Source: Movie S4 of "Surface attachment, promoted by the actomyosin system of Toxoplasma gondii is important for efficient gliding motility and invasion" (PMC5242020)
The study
The authors compare Toxoplasma tachyzoites lacking core parts of the actomyosin system (actin ACT1, myosin MyoA, or myosin light chain MLC1) to ask what this system does in parasite motility and host cell invasion.

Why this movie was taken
It belongs to a set of time-lapse movies of control and mutant parasites on a 2D surface. Here the parasite is an mlc1 conditional knockout: rapamycin triggers removal of mlc1, and the excision switches on YFP. MLC1 is thought to anchor myosin motors at the parasite's periphery. The freshly released parasite is on a serum (FBS)-coated glass-bottom dish, with no host cell mentioned. Single panel, greyscale, FITC channel: the bright signal is YFP. Widefield DeltaVision Core, 20x objective, one frame per second; the printed clock (min:s) runs from 00:00 to 02:15. The scale bar is unlabelled; the matching figure uses 10 µm, so it is probably 10 µm. A tachyzoite is about 7 µm long.

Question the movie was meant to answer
Does a parasite without MLC1 change position or orientation on the surface, and if so, along what path and how fast?

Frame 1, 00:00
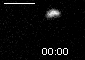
A single extracellular *Toxoplasma* tachyzoite lies on serum-coated glass, and its YFP signal reports that rapamycin-induced recombination has excised mlc1. YFP reports loss of the gene; it does not measure how much previously made MLC1 protein remains.

In the standard model, a tachyzoite glides without changing shape. Micronemes secrete adhesins at the apical tip, and these grip the substrate and couple to short actin filaments beneath the plasma membrane. MyoA, held by MLC1 and GAP45 against the inner membrane complex, drives the filaments and adhesins rearward, so the cell moves forward. On glass, control parasites glide in circles or helices at about 1 µm/s on average, with faster bursts, or twirl upright on their posterior end. Without MLC1, MyoA should lose its anchor. Yet in earlier work mlc1 knockouts, with MLC1 undetectable by 48 h and MyoA gone from the periphery, still left gliding trails about 42% as often as wild type, mostly circular (PMC3954763). The movie therefore tests whether this cell moves directionally, or only drifts or pivots.

For now the cell appears intact, with YFP filling a compact, slightly bean-shaped body. It spans about 5 µm if the bar is 10 µm, shorter than a tachyzoite lying flat, so it may be partly tilted, though dim tapered ends could also be lost in the blur. Its apical end cannot be identified, and one frame cannot show whether it is moving or firmly attached.

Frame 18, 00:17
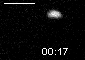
The parasite jitters on the spot without gliding. Its long axis swings clockwise by roughly 20–25° over the first 8 s, back by 11–14 s, and clockwise again by 17 s. Its centre shuttles within about 1.2 µm, more along the body than across it and once by 0.8 µm in a second, and ends half a micrometre from its start (taking the bar as 10 µm). At the roughly 1 µm/s of the control parasites, continuous gliding would have covered about 17 µm of path.

Ordinary gliding should push a cell persistently toward its apical end, and twirling should turn it one way; these reversals fit neither. The cell is not glued flat along its length. Thermal agitation of a loosely held cell could plausibly produce shifts and swings this size, and its confinement suggests a weak adhesive tether. Steady flow is less likely, since it should carry the cell one way. Weak motor force that keeps changing direction remains possible: tachyzoites can show back-and-forth patch or pendulum gliding (PMC11631758).

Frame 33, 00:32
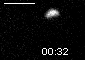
The parasite changes from jittering to directed travel: from about 22 s it slides one way, end-first, along a slow arc. Until then it still shuttles, shifting about 0.7 µm and tilting less than 10° further clockwise. Over the next 10 s its centre advances about 1.4 µm without one backward step (bar taken as 10 µm), or roughly 0.14 µm/s, while the long axis turns about 30° anticlockwise. The convex side faces right of the direction of travel.

The key change is in the quality of the movement. Sideways jitter falls about fivefold, to a few hundredths of a micrometre per second, and the turn becomes smooth. A cell knocked about thermally should move sideways and backward as well; this one now follows its own axis. It has probably made a firmer contact with the glass and begun a very slow curved glide, at about a seventh of the control average. What supplies the force is not reported: residual MLC1-anchored MyoA, another motor or rearward membrane flow are all candidates. Flow of the medium could still mimic a run this short.

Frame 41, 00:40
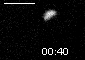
The parasite keeps up its slow curved glide, led by the same end as since 22 s. Its centre advances about 0.9 µm in 8 s with no backward step (bar taken as 10 µm), roughly 0.1 µm/s or about an eighth of the control average. Its long axis swings another 15–20° anticlockwise, and the convex side stays on the right of travel.

The direction of travel stays within a few degrees of the long axis and bends with it, while the cell hardly moves sideways. That is what force applied along the body gives, and it argues against thermal motion, which should also push the cell sideways and back. Stage drift cannot explain the turning; slow flow of the medium could, but it would have to keep pointing along a turning cell. The arc, anticlockwise with the concave side inward, has the geometry of circular gliding (PMC3906025), at very low speed. Which protein pulls cannot be told: residual MLC1 may persist, or another motor may act.

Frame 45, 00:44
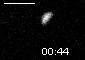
The parasite speeds up along the same arc, the most convincing gliding so far. Its centre advances about 1.4 µm in 4 s (bar taken as 10 µm), or some 0.35 µm/s, in four similar steps without a reversal and almost without sideways shift. The body turns another 15–20° anticlockwise and keeps its length, so the cell moves as a rigid unit.

The travel direction has swung round with the long axis since 22 s, with the same end leading and the convex side on the right. A steady flow or stage drift would keep one direction, so these become poor explanations, and a persistent, axis-following run does not look thermal. The speed is a little over a third of the control average and matches the mean of another mlc1-excised parasite in this study that circles repeatedly. The cell can therefore generate directed force, probably by residual MLC1-anchored MyoA, another motor or rearward membrane flow. The apical end is unmarked; it leads in normal gliding, so the leading end is probably apical.

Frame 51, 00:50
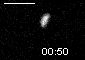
The parasite slows but stays on its arc, so the faster stretch was a burst in a stop-start glide. It covers about 0.9 µm in 6 s (bar taken as 10 µm), or roughly 0.15 µm/s, less than half its previous pace. Seconds of about 0.2 µm alternate with slower ones: it nearly stops by 49 s, then steps forward again in the last second. The same end leads, with no backward step.

Its long axis turns another 15° anticlockwise, about the same angle per micrometre as before. Turning therefore tracks advance, as expected when a curved body slides along its own curve, and less as expected of a cell pivoting on a tether. The domed side still lies on the right of travel, but from about 47 s it begins to flatten, which suggests that the cell is starting to roll about its long axis.

Intermittent force, with adhesions engaging and slipping, fits this uneven pace better than thermal motion or steady flow. The frames do not report which motor, if any, is responsible.

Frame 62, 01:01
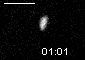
The parasite creeps forward while rolling slowly about its long axis. Its centre shifts about 1 µm in 11 s (bar taken as 10 µm), or roughly 0.1 µm/s. It barely moves until about 54 s, then edges on in small steps with the same end leading and almost no sideways shift. The long axis turns only another 10° or so anticlockwise, and body length hardly changes.

The body's dome keeps flattening: by 01:01 the outline is much more symmetrical than at 00:50, although length is kept. A rigid crescent looks straighter when its curved side rotates toward or away from the glass, so rolling is the simplest reading. It also explains the gentler turn, because less of the body's curvature now lies in the plane of the surface to steer the path.

Forward creep with rolling is a component of helical gliding (PMC3906025), here very slow. Residual MLC1-anchored MyoA, another motor or rearward membrane flow could power it. Stage drift cannot roll the cell, though slow fluid flow might nudge a loosely held one.

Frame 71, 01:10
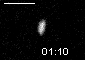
The parasite slides end-first without turning much, then lurches. Its centre moves about 1.5 µm in 9 s (bar taken as 10 µm), averaging some 0.17 µm/s. It creeps about 0.8 µm by 01:08, almost stops by 01:09, then covers 0.6 µm in the last second, its fastest forward step so far. The path stays within about 10° of the long axis, which turns only several degrees.

The near-straight run fits the body's present pose. Its outline is almost symmetrical, as if the crescent's curve now points toward or away from the glass, so it cannot steer the cell sideways. Translation and turning are thus linked through how the body lies.

A pause followed by a single-step lurch suggests adhesions that hold and then release, with force still being applied along the axis. Residual MLC1-anchored MyoA, another motor or membrane flow could do this. Thermal motion is a poor fit, since the cell moves neither backward nor noticeably sideways. The leading end looks slightly tapered, but too blurred to call apical.

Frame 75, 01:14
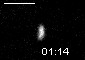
The parasite makes its fastest run so far and rolls over as it does so. Its centre advances about 1.7 µm in 4 s (bar taken as 10 µm), averaging 0.4 µm/s. It starts slowly, peaks near 0.8 and then 0.55 µm/s between 01:11 and 01:13, close to the control average, and barely shifts in the last second. The same end leads, and the long axis turns only 5–10° anticlockwise.

Until 01:12 the slight bulge of the body is on the right of travel; from 01:13 it is on the left. A tachyzoite is stiff, so this change of side most probably means that the crescent has rotated about its long axis, completing much of a half turn that began more gradually. The body also looks slimmer and its leading end blunter, as expected when a different face is seen.

Forward movement together with a half roll is the hallmark of helical gliding (PMC3906025), and the control helical parasite shows the same change of side. Passive drift would not readily tie rolling to the fastest advance. The force could come from residual MLC1-anchored MyoA, another motor or membrane flow.

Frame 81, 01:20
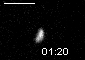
The parasite keeps moving with the same end leading, but now curves the other way. Its centre shifts about 1.2 µm in 6 s (bar taken as 10 µm), or some 0.2 µm/s. Most of this comes by 01:17, with the fastest second near 0.4 µm/s, and the cell then slows to about 0.1 µm/s.

The long axis swings about 15° clockwise, mainly between 01:15 and 01:17, reversing the earlier anticlockwise turning. The reversal follows the roll: the convex side has settled clearly on the left of travel, and the path bends toward the concave side, as it did before. The cell's own curvature therefore seems to steer it, and turning the crescent over turns the arc over.

Since 01:08 the cell has travelled roughly 3.5 µm one way, about three-quarters of its visible length. Thermal motion, stage drift or steady flow would not be expected to reverse the turn together with the body's pose. A slow, intermittent helical-type glide fits better, driven by residual MLC1-anchored MyoA, another motor or rearward membrane flow.

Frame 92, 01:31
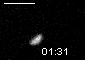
The parasite glides in pauses and lurches along its new clockwise arc. It holds its position until about 01:22 and barely moves by 01:24, then lunges roughly 0.9 µm end-first in the next 2 s, peaking near 0.6 µm/s (bar taken as 10 µm). It stalls again before creeping about 0.5 µm by 01:31. The whole interval yields about 1.8 µm, or 0.16 µm/s.

The body turns another 30–35° clockwise. The turn comes with the advance: the lunge second alone brings about 10°, and the axis hardly turns during the pauses. The convex side stays on the left of travel, and the cell moves neither backward nor noticeably sideways, so the path bends with the body.

This coupling fits force along a curved, gripping cell, with adhesions that hold and then release. Residual MLC1-anchored MyoA, another motor or membrane flow could supply it. Stage drift cannot explain the turn, and neither steady flow nor thermal motion explains stop-start travel that follows the changing axis.

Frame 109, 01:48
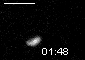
The parasite slows into a full stop and only just starts again. Its centre shifts about 0.9 µm in 17 s (bar taken as 10 µm), or 0.05 µm/s. More than half of this comes by 01:36; the cell then stays still for about 8 s, and edges on by 0.3 µm after 01:45. The long axis turns another 15° clockwise, and body length hardly changes.

The turning happens while the cell advances and ceases while it is stopped, when both position and angle are nearly fixed. The cell is therefore firmly held between moves, probably by adhesive contacts with the serum-coated glass, and does not swing on a loose tether as it did at the start. Its convex side stays on the left of travel, with the same end leading.

Stopping and restarting along the same arc fits force that is weak or intermittent, or adhesions that let go too seldom. Another mlc1-excised parasite in this study also stops and restarts while circling. Steady flow or stage drift should not pause in this way, and thermal motion should jostle a free cell.

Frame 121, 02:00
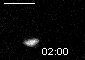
The parasite resumes a slow, end-first glide on the same clockwise arc, then stops again. Its centre moves about 0.9 µm in 12 s (bar taken as 10 µm), or some 0.08 µm/s, in small steps with a pause near 01:52–01:54 and no lunge; the last 2 s bring almost nothing. The long axis turns a further 15° or so clockwise, and the body keeps its length.

The clockwise turn now totals about 75° since 01:15, over 4–5 µm of path. That is roughly 16° per micrometre, the same curvature as the earlier anticlockwise arc but with the convex side now on the left. The travel direction has followed the axis all the way round, with the same end leading. A fixed flow or stage drift would not do this, and the cell moves hardly at all sideways, which argues against thermal wandering.

A weak, intermittent glide steered by the crescent's own curvature is the better reading. Its source of force remains unknown: residual MLC1-anchored MyoA, another motor or rearward membrane flow could all contribute.

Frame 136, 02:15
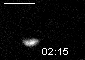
The parasite has come to rest. Over these 15 s its centre stays within about 0.2 µm (bar taken as 10 µm) and its long axis within several degrees, close to the measurement limit. A loosely held cell should have wandered about a micrometre and turned by tens of degrees, as this one did in its first 20 s, so adhesive contacts probably now hold it firmly. Its crescent outline is kept, with no sign of damage.

Overall, this mlc1-excised parasite changes position and orientation. After jittering in place until about 00:22 it covers about 13 µm of end-first path by 02:00, averaging 0.14 µm/s. It turns anticlockwise, rolls about half a turn during its fastest run, then turns clockwise. The path follows the changing long axis, which thermal motion, stage drift or steady flow do not explain well. This is best read as a slow, intermittent glide with a helical half roll, far below the control average of about 1 µm/s. Residual MLC1, another motor or membrane flow could supply the force; one unmarked cell cannot say which.

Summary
In the standard model, tachyzoite adhesins grip the substrate and are pulled rearward by actin and MLC1-anchored MyoA, driving the cell forward. This YFP-positive, mlc1-excised parasite should lack that anchor, unless older MLC1 protein persists.

It first jitters in place (00:00–00:22), as a loosely held cell would. From 00:22 sideways jitter falls about fivefold and the cell advances slowly, always with the same end leading. It turns anticlockwise, with a burst near 00:44, and begins to roll from about 00:47. In its fastest run (01:11–01:13) its convex side passes from the right to the left of travel. After 01:15 it turns clockwise, lunges near 01:25, stops for about 8 s from 01:37, creeps until about 02:00 and rests by 02:15.

Net displacement is about 12 µm (bar taken as 10 µm), and the path bends with the long axis. The early jitter, continued as a random walk, would typically give 2–3 µm over the travelling period, and fixed drift or flow would not follow a turning cell. The best reading is a slow, intermittent glide that includes a helical half roll; a changing flow with adhesive catches is not strictly excluded.

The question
The movie answers this: the parasite changes position and orientation. The frames at 00:00, 00:40, 01:10, 01:31 and 02:15 trace a shallow S-shaped path, with the long axis swinging one way and then back. Displacement is about 1 µm by 00:40, 9 µm more by 01:31, then 2 µm to the end. Speed averages about 0.1 µm/s net, about 0.18 µm/s between 00:40 and 01:31, and peaks near 0.6–0.8 µm/s in single seconds. The study's control circular and helical parasites average about 0.9–1 µm/s, so only the peaks approach them. Another mlc1-excised parasite circles at about 0.3 µm/s. The movie does not show what generates the force, and one cell cannot represent the mutant population. In earlier work MLC1 was undetectable 48 h after excision and MyoA was lost from the periphery, yet trails still formed at about 42% of the wild-type rate (PMC3954763), so residual MLC1 is not the only candidate.

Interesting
1. The convex side changes sides between 01:12 and 01:13, so the parasite probably rolled about half a turn. Both arcs bend toward the concave side by about 16° per micrometre, first anticlockwise, as in circular gliding, then clockwise, as in the helical arc (PMC3906025). Body curvature may therefore still steer this mutant. Confidence is fairly high for the change of side and moderate for a true roll; fast 3D imaging with an apical marker would test it.

2. The parasite lurches and pauses, and turns mainly when it advances. The circling mlc1-excised parasite is also stop-start. Adhesive contacts may engage and slip without firm motor anchoring. Confidence is moderate for the pattern and low for its cause; reflection interference or traction microscopy, with controls, could show contacts forming and releasing.

3. Early jitter gives way to directed travel at about 00:22 and to near-complete rest later, suggesting progressively firmer attachment, perhaps from accumulating adhesins. Confidence is moderate for attachment and low for its cause. Flow-detachment assays and micronemal secretion inhibitors could test this. Cytochalasin D, MLC1 staining and tracer beads would separate actin-based force, residual protein and flow.

